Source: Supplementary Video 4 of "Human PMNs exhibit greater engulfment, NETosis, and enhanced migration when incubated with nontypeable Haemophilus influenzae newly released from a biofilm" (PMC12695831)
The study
The authors mix human neutrophils (PMNs), isolated from donor blood, with nontypeable Haemophilus influenzae (NTHI) from three sources: grown planktonically, taken from the fluid above a biofilm, or newly released from a biofilm by an antibody. They compare PMN behaviour across these populations in three clinical isolates.

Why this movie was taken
It should be the planktonic (mid-log phase) condition for isolate 1128. Bacteria were labelled with FM 1-43 (green, membrane) and pHrodo Red (red, fluoresces in acidic surroundings such as a phagolysosome), and left to adhere to glass; PMNs were added just before imaging. PMNs carry no added label. Single panel, fluorescence over a grey transmitted-light-type image, 100x magnification. Capture was every 30 s, for 35 min in total for this isolate; the file has only 18 frames, so its frame interval is uncertain. No clock or scale bar. The authors note that green can photobleach.

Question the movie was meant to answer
What do PMNs do when they meet these bacteria, in terms of uptake, red signal, cell integrity and number of PMNs in view?

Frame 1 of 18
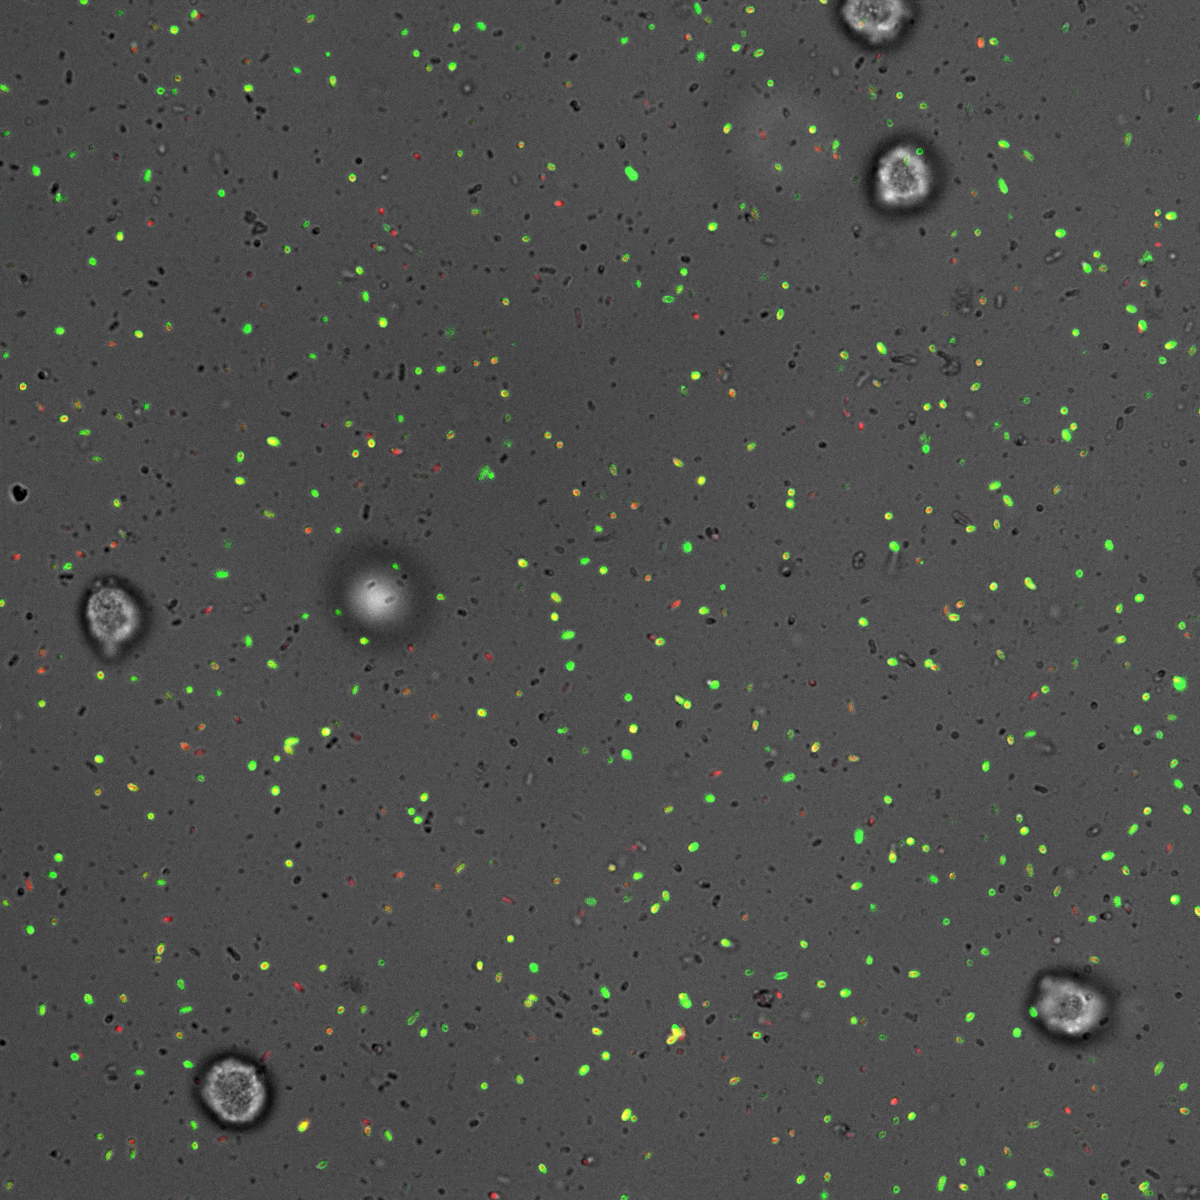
Human neutrophils have just been added to a lawn of nontypeable *Haemophilus influenzae*, and the contest has barely begun. Neutrophils normally settle, spread, crawl toward bacterial products and formyl peptides, and engulf bacteria through receptors for complement, antibody or surface sugars. The phagosome then fuses with granules that deliver proteases and antimicrobial peptides, while NADPH oxidase generates oxidants. Neutrophil phagosomes can stay near neutral at first, so pHrodo may brighten later than uptake itself.

Here about five neutrophils are in focus near the glass, compact and granular, mostly rounded, with one drawn out at one end, perhaps starting to polarise. Another is a blurred bright disc, probably still sinking. None holds a clear load of labelled bacteria, though one has a labelled bacterium at its edge. Hundreds of short rods lie mostly singly or in small groups, as expected for planktonic cells, far outnumbering the neutrophils.

FM 1-43 marks many bacteria, some as a rim, but others are unlabelled. Many free bacteria already carry pHrodo signal, so the dye has a baseline outside phagosomes; only a gain in signal within a neutrophil would suggest acidification. The test is whether these neutrophils capture bacteria, acidify them, stay intact and gather.

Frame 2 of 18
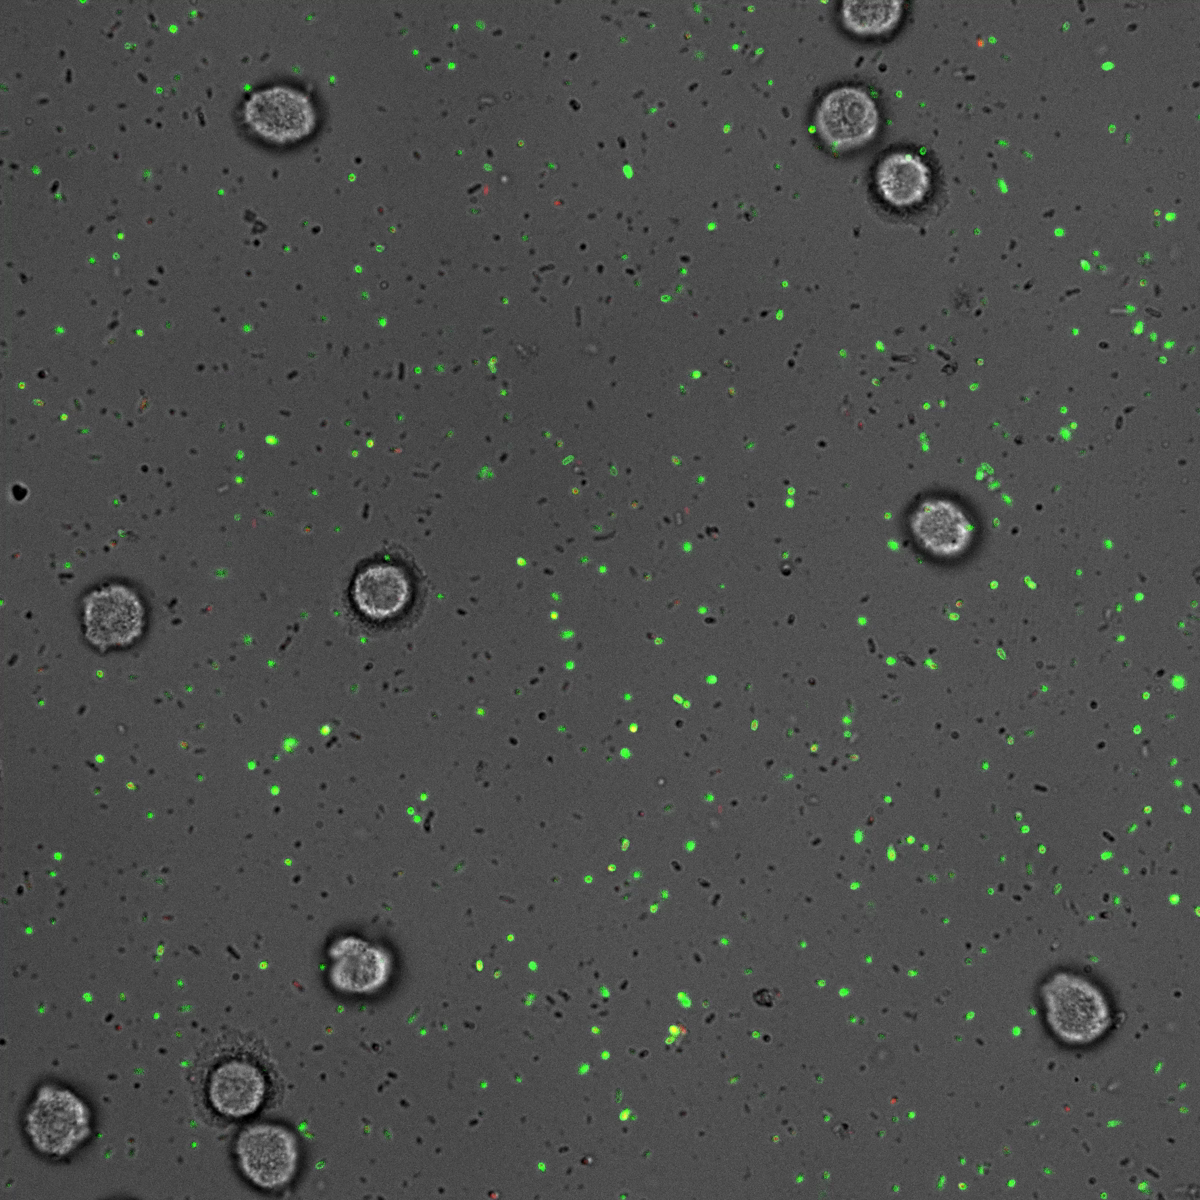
Neutrophils are reaching the glass faster than they are clearing bacteria: about twelve are now in focus, against five before. The blurred cell has come into focus almost where it was, which supports the idea that it was sinking. The other newcomers may also have settled, or crawled in between frames; recruitment by bacterial signals cannot be separated from sedimentation here.

Some cells are beginning to spread. At least three, including the settled one, have a thin, grainy fringe around a compact body, probably actin-driven lamella gripping the surface. Another pushes out a blunt lobe, while the earlier drawn-out cell has pulled most of its tip back and looks rounder, so its polarity was not sustained.

Free bacteria mostly hold their positions but lose much of their pHrodo signal, and many also lose FM 1-43, far from any neutrophil. Bleaching or dye loss is likelier than killing. A few labelled bacteria touch neutrophil edges, but no neutrophil shows a clear internal pHrodo gain, and all look intact.

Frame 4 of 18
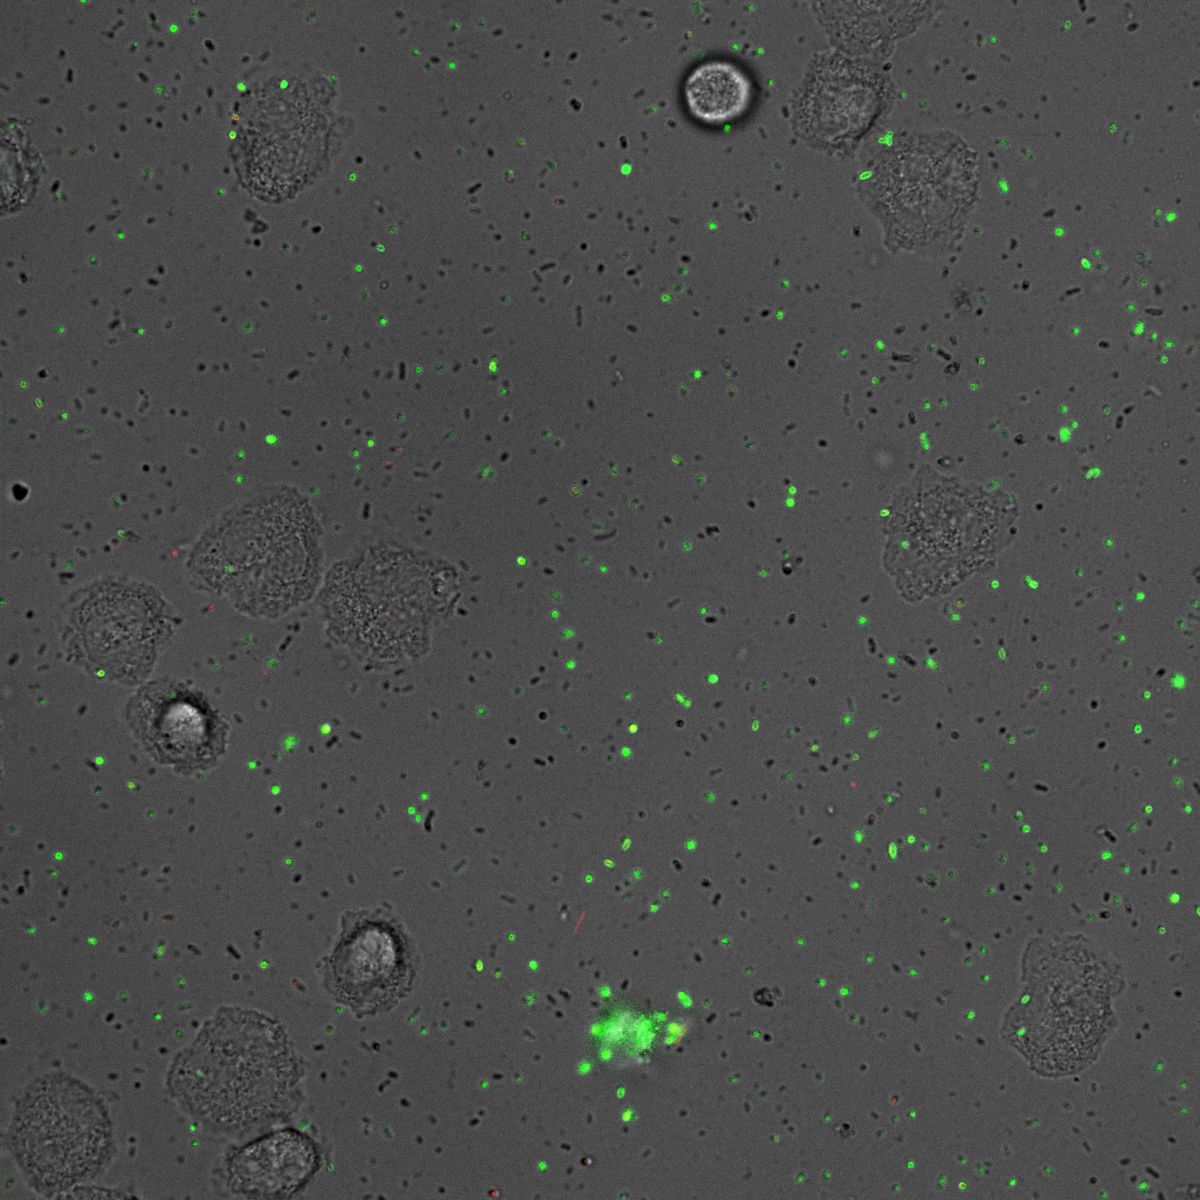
The neutrophils have switched from settling to adhesion and full spreading. Fringed cells flattened first, and by now most have gone from compact bodies to broad, thin, granular sheets with ruffled edges. Others are still at a "fried-egg" stage, with a thick centre inside a lamella, and one recent arrival is still round. Integrin adhesion and outward actin growth probably drive this, as in other neutrophils trying to engulf a surface too large to enclose. Continuous outlines and retained granules favour spreading over lysis. About sixteen are in view, so arrivals continue.

Spreading brings neutrophil membrane over many fixed bacteria. A few FM 1-43-labelled rods lie within their outlines, but could be engulfed or merely trapped beneath. No neutrophil shows a clear internal pHrodo gain.

A diffuse FM 1-43-bright mass has appeared where no neutrophil stood, among bacteria that stay in place. It probably drifted in, perhaps a bacterial clump or damaged cell membrane; the adjoining pHrodo-positive bacteria were already there.

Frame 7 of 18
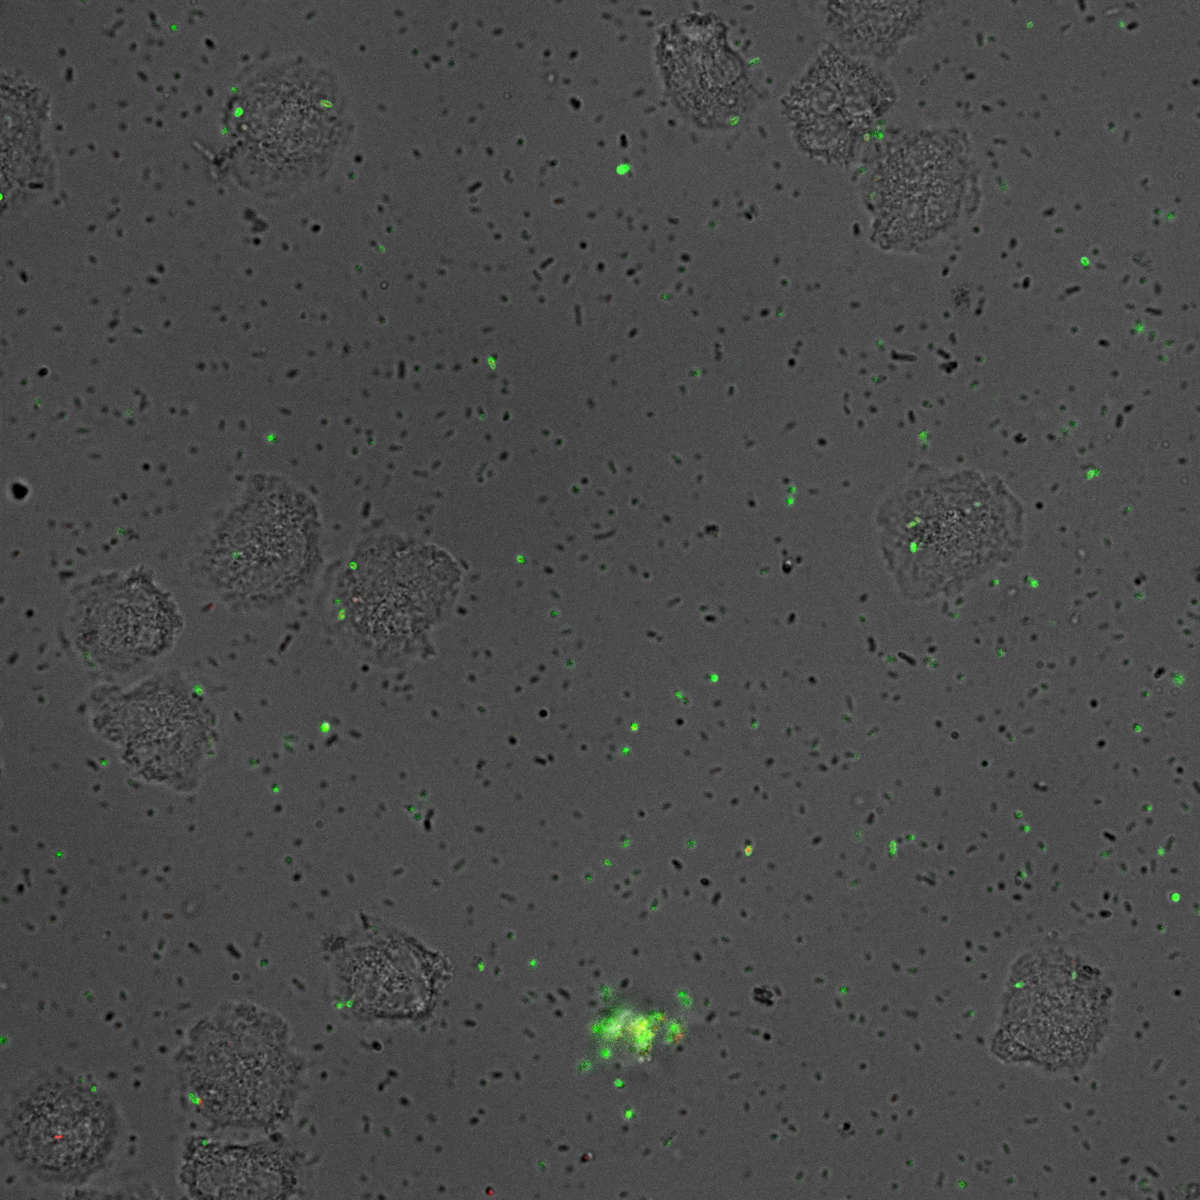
The neutrophils have finished settling and now work their ground in place, ruffling and gathering bacteria more than migrating. The remaining thick-centred cells flattened first, then the last round one spread. About sixteen are still in view, so net arrival has stalled, and all keep continuous outlines.

Several carry FM 1-43-labelled rods inside or at the margin; in one isolated neutrophil, a small group persists well within the outline, favouring capture over chance overlap, although adhesion beneath it remains possible. Another has narrowed and folded its edge, with rods collected along it, probably as actin-driven membrane pulls them in. Tiny pHrodo spots appear within a couple of neutrophils, a first but weak hint of acidification.

The FM 1-43-bright mass gains pHrodo signal with no intact neutrophil around it, so local acidity, new dye binding or a focus shift could explain it. Elsewhere free bacteria lose FM 1-43 but remain as dark rods: bleaching, not clearance.

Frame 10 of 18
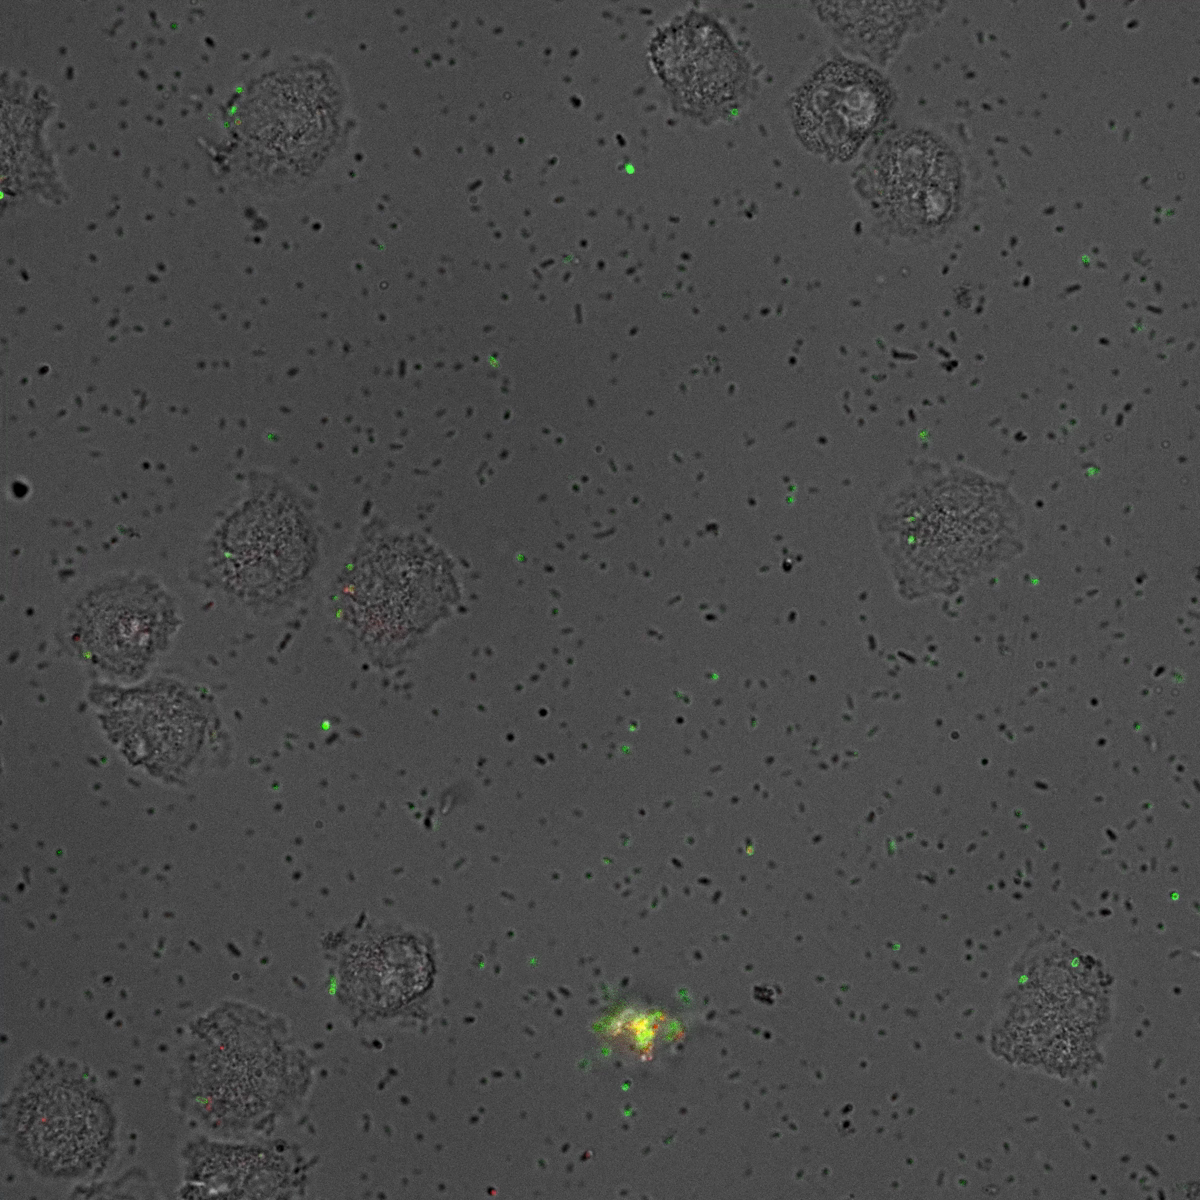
The neutrophils are probably starting to acidify captured bacteria, though patchily. In one of the central-left group, a pHrodo spot appears just inside the margin beside FM 1-43-labelled rods, brightens, and is joined by finer spots deeper in. A neighbour gains a small central cluster. Because surrounding signals tend to bleach, this gain strengthens the earlier hint of phagosome maturation, though dye passed from bacteria into granules could contribute. Other captures lag: the isolated neutrophil's internal rods stay without pHrodo, and a lower cell still holds rods at its edge.

Several neutrophils also contract, drawing in lamella as a smooth, bright region forms, probably thickened cell body or nucleus, or a vacuole. At least two then lose this region while remaining spread, favouring reversible actomyosin remodelling over lysis. About sixteen remain, with no visible rupture.

The extracellular mass keeps gaining pHrodo as its FM 1-43 fades, making a one-off focus shift less likely; dye binding or local acidity remains possible. Most free bacteria persist, so clearance is minimal.

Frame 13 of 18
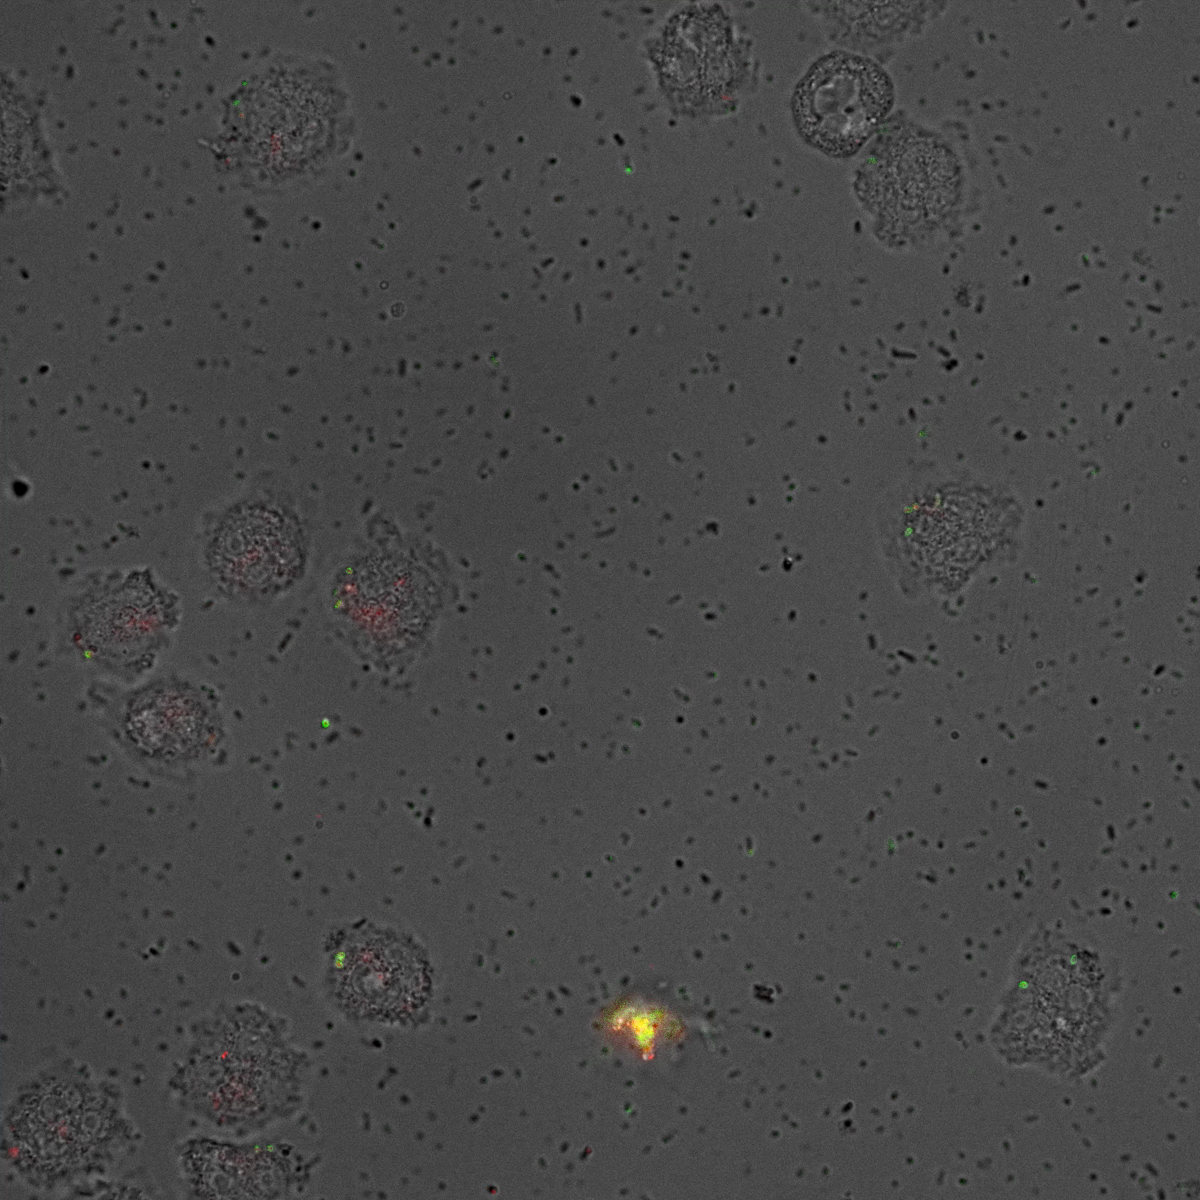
The neutrophils' pHrodo signal is now spreading through the population, probably as compartments acidify: spots multiply in most central-left and lower-left cells, and a few appear in the top-left one. In the brightest cell, the deep cluster builds over successive frames while the marginal spot persists, as expected if captured material moves inward and fuses with acidic compartments. Scattered free bacteria show no gain, but the extracellular mass gains pHrodo strongly and now carries a labelled, flexing thread, perhaps membrane or DNA, so the signal is not exclusive to neutrophils. Many spots are finer than a rod and may be digested bacteria or dye in granules.

The lower neutrophil keeps its FM 1-43-labelled rods against its margin, and these gain pHrodo too, so a phagosome may be forming there, though engulfment is unproven. Its deeper spots may have another source. The isolated neutrophil, lagging before, has faint pHrodo beside its rods.

Several cells round up. In one near the top, with a smooth margin, the clear region resolves into linked lobes, most likely its segmented nucleus. About sixteen remain, none visibly ruptured. Most of the lawn persists.

